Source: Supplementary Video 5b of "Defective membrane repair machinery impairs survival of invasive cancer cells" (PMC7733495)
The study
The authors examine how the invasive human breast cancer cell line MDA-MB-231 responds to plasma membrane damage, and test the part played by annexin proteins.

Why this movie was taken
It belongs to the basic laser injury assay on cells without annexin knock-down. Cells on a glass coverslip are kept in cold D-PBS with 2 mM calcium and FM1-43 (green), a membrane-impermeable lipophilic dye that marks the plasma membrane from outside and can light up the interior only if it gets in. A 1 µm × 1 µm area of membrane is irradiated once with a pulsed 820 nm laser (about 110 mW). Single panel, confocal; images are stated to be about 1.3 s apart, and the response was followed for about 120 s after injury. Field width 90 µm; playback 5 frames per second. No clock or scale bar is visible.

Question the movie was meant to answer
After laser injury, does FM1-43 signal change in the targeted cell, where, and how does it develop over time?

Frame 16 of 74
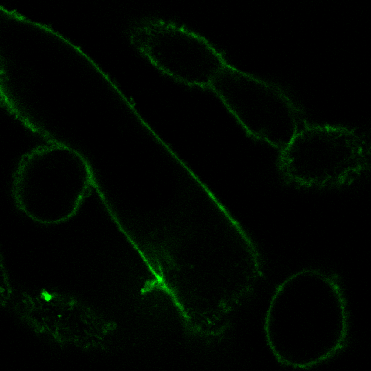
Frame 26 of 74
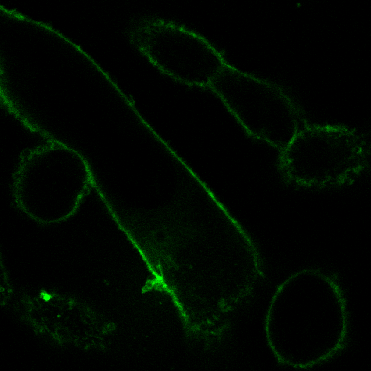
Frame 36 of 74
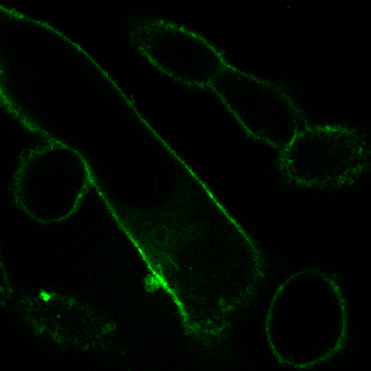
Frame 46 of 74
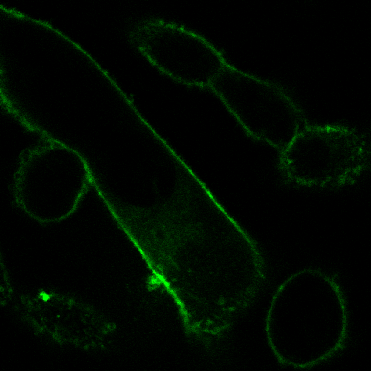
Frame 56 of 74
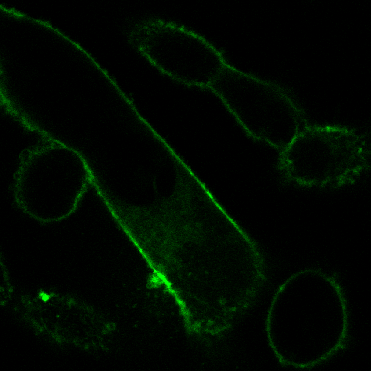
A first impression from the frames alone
The wounded cell's surface rim brightens well away from the hole, including on the opposite flank. Seen in frames: the rim of the wounded cell becomes brighter than before injury along the injured flank, and later along the opposite flank, while the isolated cell's rim is steady. Established: FM1-43 fluorescence increases when anionic phospholipids are exposed, and calcium can activate scramblases. Inference: either dye from inside is labelling the inner leaflet, or calcium-triggered scrambling is exposing phosphatidylserine outside. Under the scrambling reading, part of the rise commonly scored as dye entry would be a surface change.

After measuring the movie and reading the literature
Wounded cell's edge brightens far from the hole
After a laser punctures one spot on a breast cancer cell, a stretch of that cell's dye-stained outline opposite the hole grows about 1.5 to 2.3 times brighter (also seen in the one other wounded cell filmed), most likely because dye that leaked in coats the membrane from inside, although this dye cannot tell which face of the membrane changed.

First, what is missing: no test here shows which face of the membrane brightened. Dye washout, external LactC2, a calcium reporter or a scramblase-deficient line would be needed, and none exists in this paper's movies.

What is seen is real. FM1-43 glows when bound to lipid, and the assay reads its rise as entry through the hole. In the main movie the wounded cell's outline also brightens away from the hole: 1.48-2.29x in 6 of 6 bins on the facing part of the opposite flank, and 1.38-2.94x in 6 of 6 bins on the injured flank outside the wound. The remote part of the same cell stays at or below 1.29x in 9 of 9 bins. Haze subtraction leaves most of it. Uninjured neighbours drift up by 1.03-1.25x on average and 1.43x at most, so the weakest bins are close to control and 'steady' was slightly wrong. The second wounded cell shows the same spread, so 2 of 2 cells.

The order of events first looked like evidence for a surface change. Scaled to the end of the movie, the far rim reaches half its gain before the cytosol beside it in 8 of 8 bins, and in 7 of 9 unsaturated bins of the second cell. My re-test weakened this. Scaled to frame 40, the main cell's early rise is split, 3 rim first and 4 inner first. In the second cell most bins keep the rim first, but its onset test is mixed (5 rim, 5 tied, 3 inner). Cytosol midway across the main cell brightens about together with the far rim.

I therefore favour dye from inside coating the inner leaflet (about 65%, inferred): the gain is local, spreads over tens of seconds and follows the final internal dye (Spearman 0.88). Lipid scrambling or membrane addition outside (about 20%) stays possible; such FM-dye brightening is known after electric pulses (PMC1624827) and ionophore (PMC6345885). Edge tilt may contribute.

The paper shows the brighter rim in Fig. 4a without comment and integrates the whole cell. Fig. 4 also marks this as the resealing cell, so files 5a and 5b appear swapped. Fig. 6 shows annexins at the wound only, in permeabilised cells, so it does not settle the matter. Rim gain outside the wound is about 10% of this cell's total, too little to overturn the readout. What is left as new is a modest measurement in two cells.

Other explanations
1. Calcium-triggered scrambling or membrane addition raises outside binding (about 20%). For: the rim is ahead of adjacent cytosol in the end-scaled timing of both cells; in the second cell +20% is passed at 26 µm by frame 6 and 51 µm by frame 13; ionomycin raises reversible FM4-64 binding in Jurkat cells. Against: the lead shrinks or vanishes with early scaling in the main cell; gain is local and tracks internal dye; cold buffer. UNTESTED: no calcium, phosphatidylserine or washout data.
2. Edge tilt or focus change (about 10%). For: inward movement, broader starting profile at arc 230-300. Against: most-moved stretch flat; peak area doubles at some bins.
3. Blurred organelle haze (about 5%). Against: gain survives subtraction.
4. Field-wide dye equilibration: real, 1.03-1.25x on average, up to 1.43x in a bin; contributes but is too small for about 2x.
5. Dye sliding within the membrane: too slow for 51 µm in about 11 s (established lipid diffusion, about 1 µm²/s).

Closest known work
Nearest: PMC1624827 (opened at FM1-43 passages). Same: FM1-43 gain at the cell edge spreading round the cell within a minute, read as phosphatidylserine externalisation. Differs: nanosecond electric pulses on Jurkat cells; no laser hole, no repair readout.
PMC6345885 (opened): ionomycin raises washable FM4-64 surface binding; without TMEM16F it becomes non-washable through internalisation. No wound.
PMC13738708 (opened, short preprint text): phosphatidylserine exposure confined to the laser-wounded endothelial cell. Different cell; no FM dye in the text available.
PMC5031802 (opened in part): phosphatidylserine sorted to the muscle repair patch; local.
Left as new: only the measured rim-versus-interior timing and rim share in two laser-wounded MDA-MB-231 cells. Nine searches found no such measurement in open titles and abstracts.

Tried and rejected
Global intensity step, haze and movement rejected as sole causes. Cell-wide immediate response rejected: remote flank flat in 9 of 9 bins. 'Isolated cell steady' corrected to about 1.2x. The first reading of a firm 15 s rim lead was weakened: it depends on scaling to the end of a still-rising interior, and four supporting bins in the second cell were partly saturated. The reader's own refutation (rim always follows adjacent dye, or vanishes after haze subtraction) was not met, but a rim lead over adjacent cytosol does not prove scrambling. Frames 3-5 (zoomed irradiation view) excluded.

